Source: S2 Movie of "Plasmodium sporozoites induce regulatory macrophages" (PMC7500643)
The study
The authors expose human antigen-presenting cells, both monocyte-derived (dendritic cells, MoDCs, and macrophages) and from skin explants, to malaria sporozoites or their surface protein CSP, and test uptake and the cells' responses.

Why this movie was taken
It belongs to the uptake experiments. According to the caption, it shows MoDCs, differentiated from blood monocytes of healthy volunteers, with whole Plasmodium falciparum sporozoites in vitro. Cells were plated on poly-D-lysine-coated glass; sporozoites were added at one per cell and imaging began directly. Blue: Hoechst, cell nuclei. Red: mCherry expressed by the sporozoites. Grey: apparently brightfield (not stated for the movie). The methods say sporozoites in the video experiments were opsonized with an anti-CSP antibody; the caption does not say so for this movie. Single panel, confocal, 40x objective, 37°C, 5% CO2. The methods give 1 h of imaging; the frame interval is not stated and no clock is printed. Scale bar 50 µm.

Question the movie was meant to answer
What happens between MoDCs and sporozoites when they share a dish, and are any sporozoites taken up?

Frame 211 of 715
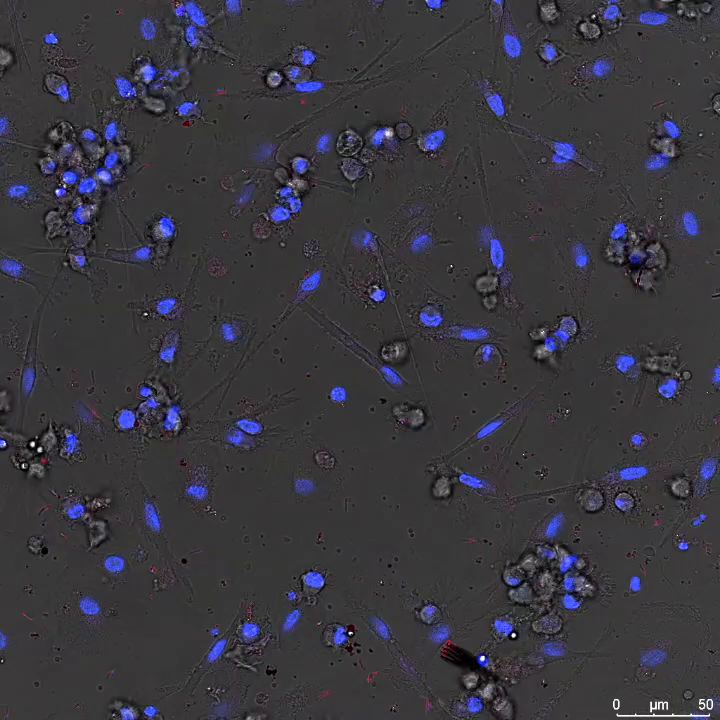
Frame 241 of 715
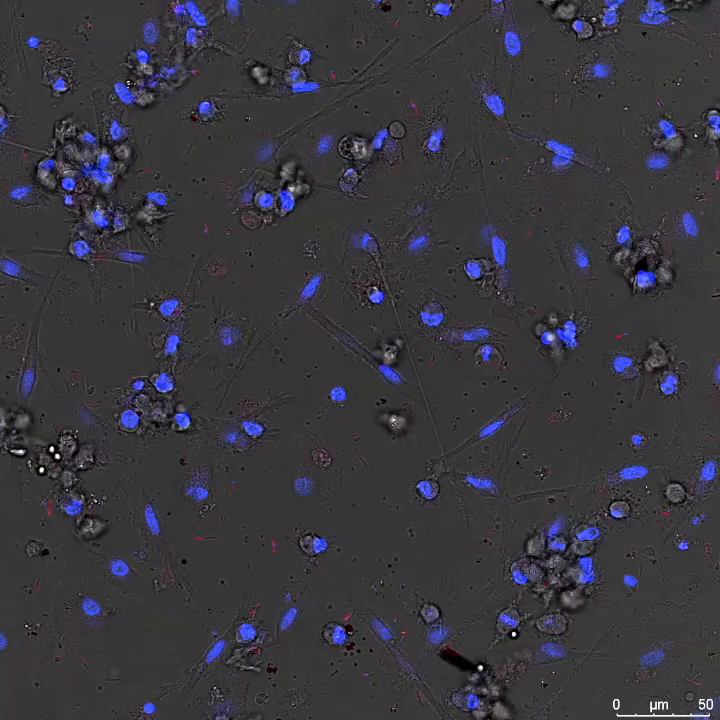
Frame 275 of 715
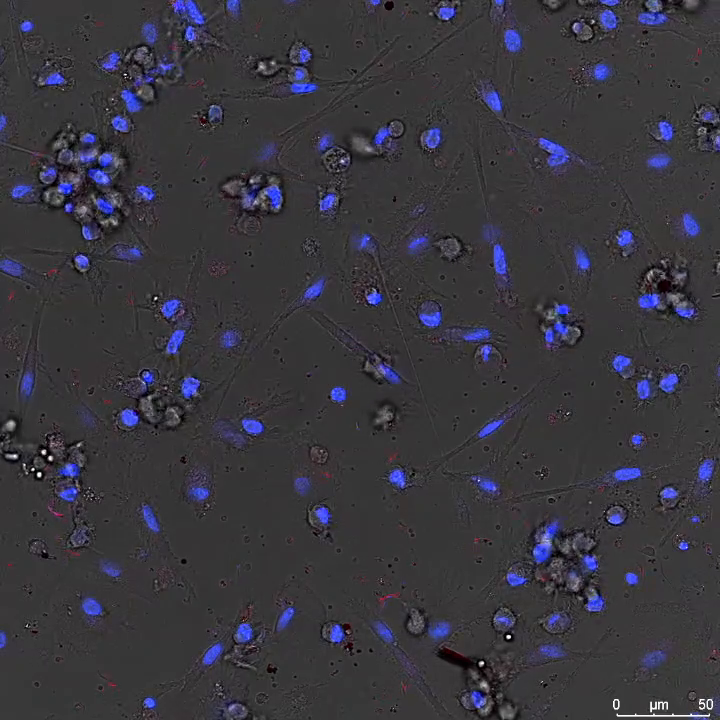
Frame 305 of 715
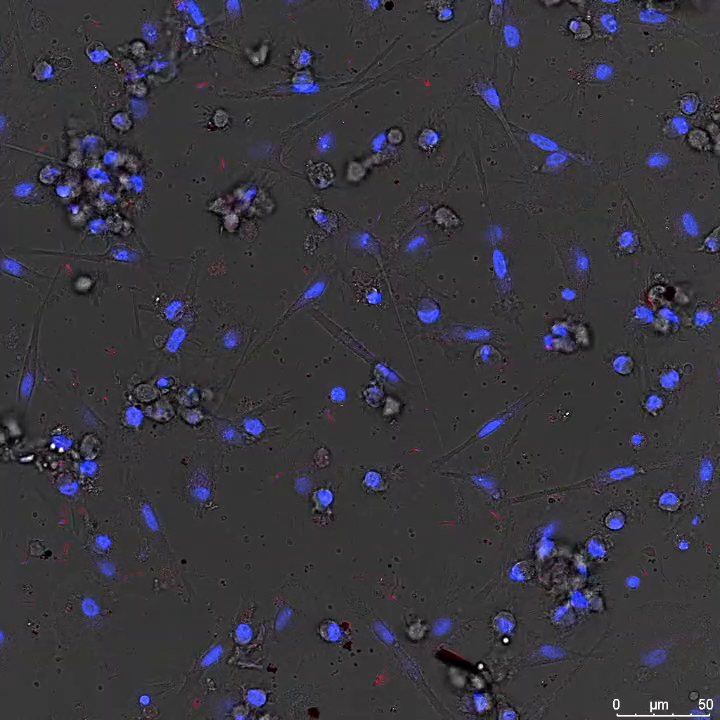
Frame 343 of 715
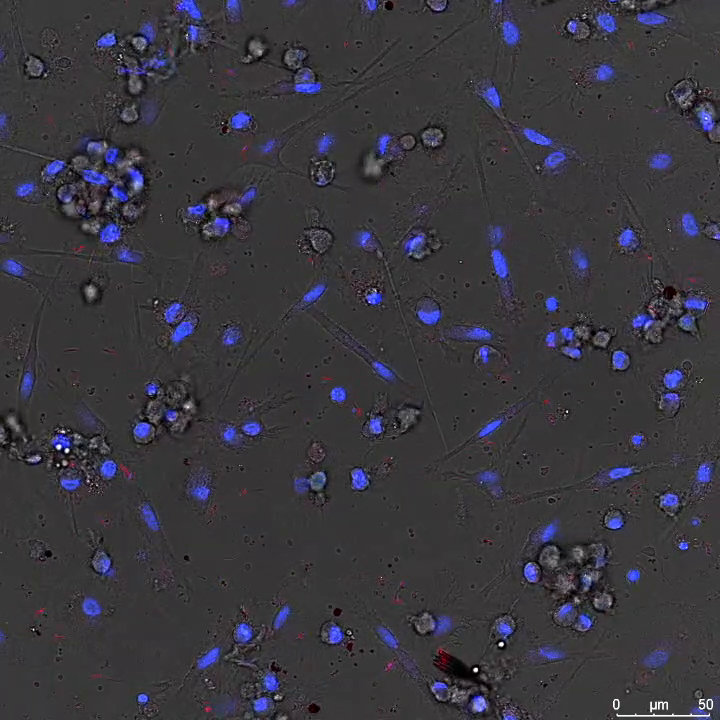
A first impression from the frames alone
A MoDC ball migrates as a unit toward a larger cluster, against the parasite drift, and merges with it. Seen in the frames: the ball shifts persistently toward the upper-left cluster across the sheets from about frame 211 to 449. I estimate very roughly 60 µm from the scale bar. The larger cluster's near side also advances, and the two are one mass by about frame 455–470. The notes mention only the final absorption. Free slivers and the tangle mostly head the opposite way along this axis, and spindle cells and a flattened ghost nearby stay put, so neither flow nor stage drift explains it. Established knowledge: leukocytes can swarm toward one another by relayed chemoattractants. Inference: clusters may attract each other or pull through a shared spindle-cell process, so encounter sites with parasites would not be random. Chance migration of one ball remains possible.

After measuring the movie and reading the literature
Immune-cell ball travels and joins larger clump
One small ball of human dendritic cells moved about 60 µm across the dish as a unit, against the drift of the parasites, and joined a bigger clump, but the other clumps in this single field showed no measurable tendency to move toward larger ones.

The tests that would settle cause cannot be run here: there is no parasite-free MoDC movie, no receptor blockade, no passive tracer, and only one field. What follows concerns one ball.

Its movement is real. A chain of roughly half a dozen MoDCs compacts into a ball by about frame 235-285 and then travels as one body, 60.5 µm net by frame 437, with straightness 0.93. A kymograph shows one unbroken band beside fixed objects. It joins the large upper-left cluster between frames 437 and 445 and is still attached at frame 601. The stage is stable, parasites drift mainly up and right, and cells share no leftward drift, so active movement is the likely reading. Details need correcting: the heading is down-left, the cluster's near edge hardly advances before contact, and while one flattened ghost stays still, another touching the ball is carried about 20 µm along.

The proposed meaning, that clusters attract each other, is not supported. Without this ball, 35 multicell tracks show a mean speed toward the nearest larger cluster of -0.03 µm per 30 frames (p=0.52). The same test detects an injected pull of 1.5 µm in 95% of simulations but one of 0.5 µm in only 30%, so a weak pull would be missed. The reported ball scores about 7. Among 28 tracks away from the edge, 11 head within 60 degrees of a larger cluster, near the 9 expected by chance, and another ball travels 31 µm away from its larger neighbour, faster than this one. The number of large objects does not fall. A random heading would meet this cluster about one time in eight.

Some results lean the other way. Of 10 tracks that moved over 15 µm, 6 point toward a larger cluster (5 of 9 without this ball), too few to be significant. One pooled test that treats repeated windows as independent gave p=0.027 with the ball and p=0.15 without it. Guidance by the spindle cell under the early path also remains possible.

Passages read in the paper do not mention moving clusters. Fig 2C appears to show this field around or after the merger, annotated only for parasites; Fig 5, S1 Fig and S3 Fig show other assays. Homotypic MoDC clustering through CD18 is known, and cancer-cell clusters merge by attraction in gel. What remains is one filmed MoDC ball moving and merging, a modest new case of familiar behaviour.

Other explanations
1. Attraction between clusters by a soluble signal: about 10%. For: ball heading cosine 0.6-0.9 for most of the run; 6 of 10 long-moving tracks point toward a larger cluster; pooled cosine p=0.027. Against: track-level tests are null with the ball (p 0.11-0.15) and without it (p 0.24-0.52); singles show none; one ball travels 31 µm away. A weak, short-range or ball-specific pull is not excluded.
2. Guidance or pull along a spindle cell: about 17%. For: the path crosses a spindle cell whose lamella points down-left, and its nucleus seems displaced along the ball's heading (median images). Against: no continuous process reaching the cluster is visible. Untested statistically, one event.
3. Flow or stage drift: about 2%. Against: fixed objects, opposing parasites, no shared cell drift; a passive tracer is missing.
4. Different cells forming the ball in turn: about 1%. Against: checks.

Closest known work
Nearest in cells, opened: PMC6783514: human MoDCs form homotypic clusters, more on non-adherent dishes, reduced by CD18 blockade. Same clumps; no cluster motion in the passages read. PMC8160655 (opened): MoDC cluster formation in low-adherence dishes; no cluster motion found. Nearest in behaviour, opened: PMC10483614 and PMC4607978: cancer-cell clusters migrate toward each other and merge in 3D gel over days, with statistics for soluble attraction. Same kind of event; cells, substrate and timescale differ, and here the statistics do not show attraction. Search results only, not opened: PMC8152805, leukocyte swarming around a target; PMC3422298, migration-dependent aggregation by local contacts. What is left as new: one filmed case of a MoDC ball moving about 60 µm as a unit, carrying a ghost, and joining a larger clump.

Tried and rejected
Flow, drift, cell turnover and coarsening were tested and found unlikely. The windows of a check drop objects at mergers, so tests were repeated with tracks kept up to the merger. Merger fates in a check are segment-area jumps, and several are passing contacts with single cells: 14 of 28 tracks end so, but only 4 of 28 with a 3-fold or larger jump, and the three besides this ball had moved only 4-12 µm. My earlier statement that this was the largest sustained move holds for distance, not speed: the ball that moved away was faster (9.8 against 6.6 µm per 30 frames). Black-speck template tracking failed by locking onto the passing ball (55 µm) and is not used. The ball alone cannot reach significance (p 0.16-0.18). Tests use every second frame of one field; the time base is unknown, and about 3 µm/min holds only if 715 frames span 1 h.

